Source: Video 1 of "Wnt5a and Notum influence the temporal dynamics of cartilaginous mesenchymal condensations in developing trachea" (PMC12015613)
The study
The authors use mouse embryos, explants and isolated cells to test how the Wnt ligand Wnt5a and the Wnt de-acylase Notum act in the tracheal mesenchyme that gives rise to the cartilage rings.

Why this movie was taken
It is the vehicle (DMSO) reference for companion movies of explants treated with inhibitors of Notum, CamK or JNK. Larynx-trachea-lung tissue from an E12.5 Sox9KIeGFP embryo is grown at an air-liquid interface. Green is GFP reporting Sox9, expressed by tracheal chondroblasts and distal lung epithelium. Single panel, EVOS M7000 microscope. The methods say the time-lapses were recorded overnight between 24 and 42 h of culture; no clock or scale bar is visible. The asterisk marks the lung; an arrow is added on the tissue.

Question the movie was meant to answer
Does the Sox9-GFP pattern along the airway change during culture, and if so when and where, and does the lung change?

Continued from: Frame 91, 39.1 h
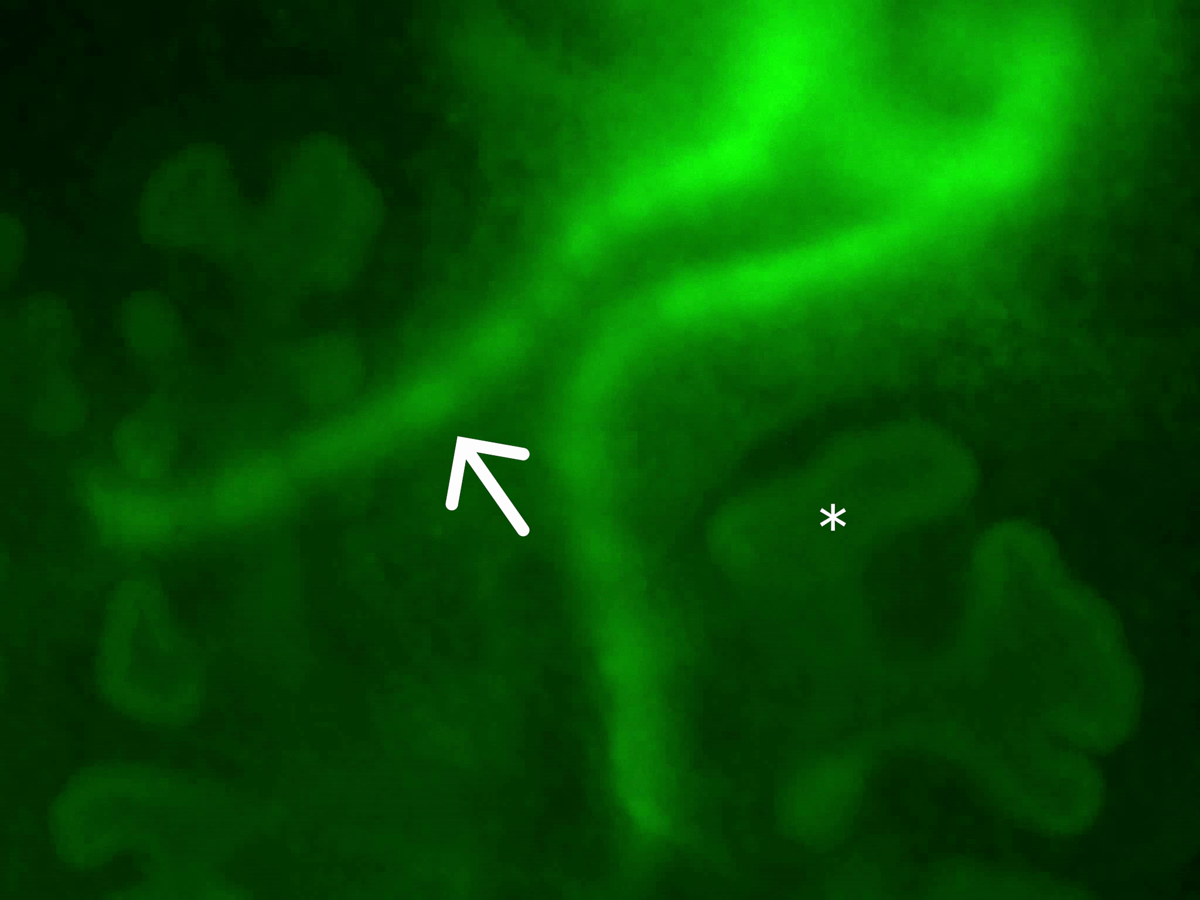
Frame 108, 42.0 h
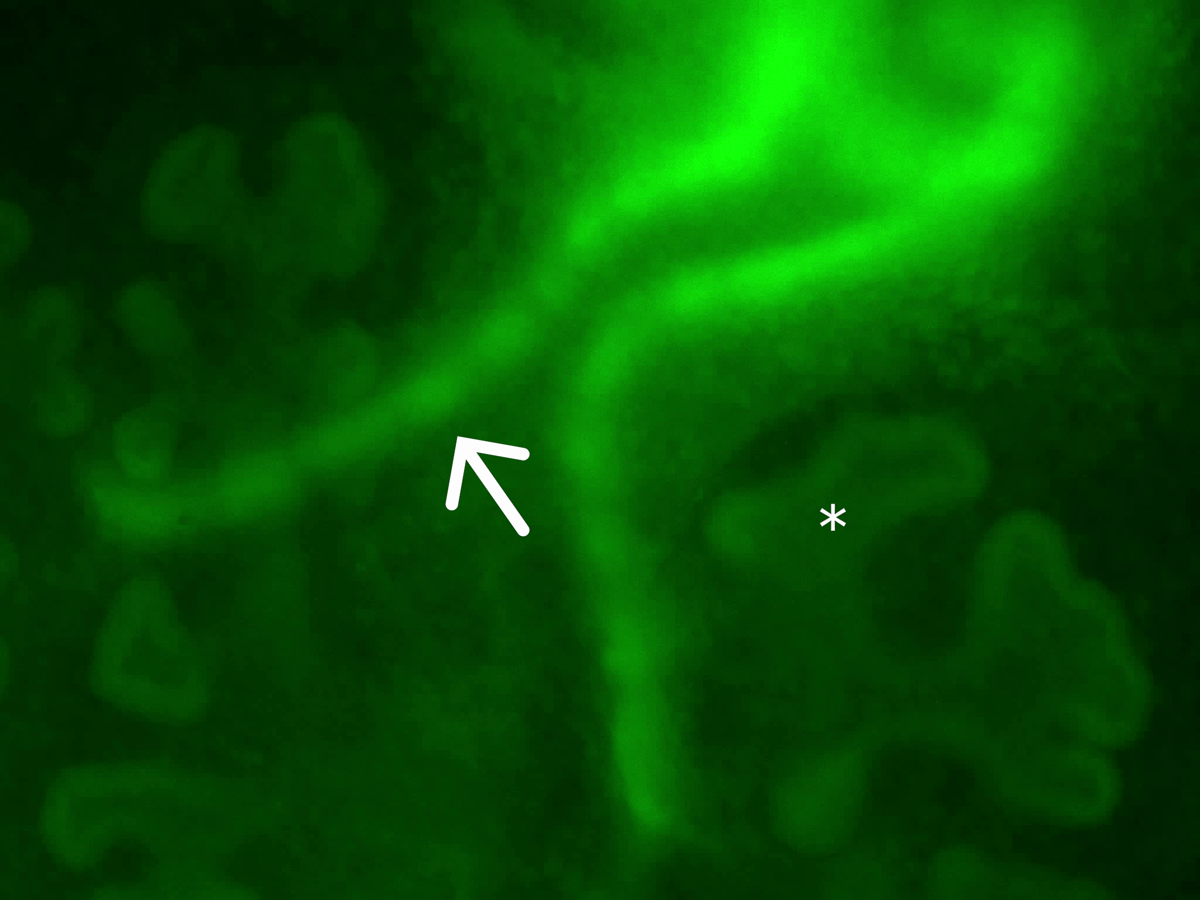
The bronchial and distal tracheal cartilage progenitors end the recording as rows of low-contrast clusters that are not yet fully separated. Sox9-GFP nodes now repeat along both main bronchi and in the distal trachea on the arrowed side, with local contrast roughly twice that at 24 h or more in the distal trachea and the unmarked bronchus. Because the nodes hold their order and sharpen over many hours, slow condensation is far more likely than noise. Sox9-GFP between them has dimmed only relative to the nodes, not in absolute terms, so it is unclear whether cells moved together or Sox9 rose faster inside clusters. In vivo the periodic Sox9 contrast also grows between E13.5 and E14.5 (PMC7642454). Nearer the larynx no rings are resolved, which may mean later condensation or overlapping bright tissue.

The distal lung epithelium is still branching. The bilobed bud's tips advance while its cleft floor stays put. The large bud and its lower lobe press together across a slit, and the dent behind its leading tip, now about twice as deep as at 36.4 h, sets that tip off as a lobe. The asterisk bud narrows between a broad leading end and a small, strongly Sox9-positive end facing the airway. The teardrop bud becomes triangular, which could precede a new branch, but it has not split.

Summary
Mouse airways stay open because Sox9-positive tracheal chondroblasts, patterned by Wnt, Shh and BMP signals, sort from continuous columns into cartilage rings. In the lung, Sox9-positive epithelial tips proliferate and branch, largely under mesenchymal FGF10. At 24 h, Sox9-GFP formed smooth bands along the trachea and main bronchi. From about 27.5 h one band became uneven in the distal trachea, just above the bifurcation; by 31.4–33.8 h it carried faint, fairly evenly spaced nodes running into the arrowed bronchus. The other main bronchus followed, mostly after 36 h. By 42 h local contrast had roughly doubled or more in the distal trachea on the arrowed side and in the unmarked bronchus, while the bands near the larynx stayed continuous and the tracheal signal rose by about a third. The distal lung epithelium grew throughout: the asterisk bud elongated and gained a bright second end, its large neighbour formed a slit beside a lower lobe and a deepening dent behind its tip, the bilobed bud's cleft deepened mainly from 34 h, and a new small bud appeared beside the arrowed bronchus.

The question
The movie answers it in part. The Sox9-GFP pattern changes from smooth columns to low-contrast repeated nodes around the bifurcation and along both main bronchi, beginning at about 27.5–31 h, in agreement with the authors' 30 h and with the in vivo appearance of periodic Sox9-EGFP by E13.5 (PMC7642454). Comparing 24, 31.4, 36.4 and 42 h shows this best. The movie does not show fully separated rings, nor whether nodes arise from cell movement or from Sox9 differences, because cells are unresolved. The lung answer is clear: it grows and branches. The supplement text identifies this as the control. The Notum-inhibitor movie stays smooth, but it mostly repeats one image after about 32 h, so it is a weak comparison for the later hours; the CamK-inhibitor movie is visibly nodular.

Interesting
Nodes appear first around the bifurcation, on one side, and no nodes are seen near the larynx by 42 h. Condensation may start distally, or thick, bright proximal tissue may conceal it. Confidence is good for the nodes and low for the order. Confocal imaging of Sox9 protein and a condensation marker at several ages, at both ends of the trachea, would test this.

The whole explant drifts together, but the bifurcation also moves toward the larynx relative to it, shortening the visible trachea by about 3%. In vivo the trachea lengthens at this stage, partly through Wnt5a-Ror2 signalling (PMC6053463). Muscle tone, flattening, or pulling by the growing lung could explain the difference. Confidence in the shift is moderate and in its cause low. Tracking landmarks with muscle relaxants, or after removing the lung lobes, would separate these.

In the large bud, fine ripples on the outer rim fade, but the dent behind its tip persists and about doubles in depth from 36.4 to 42 h. Some folds may therefore be selected as clefts while others are lost. Confidence is good for the dent and low for the mechanism. Faster imaging with a membrane label, while altering lumen pressure or contractility, would test it.

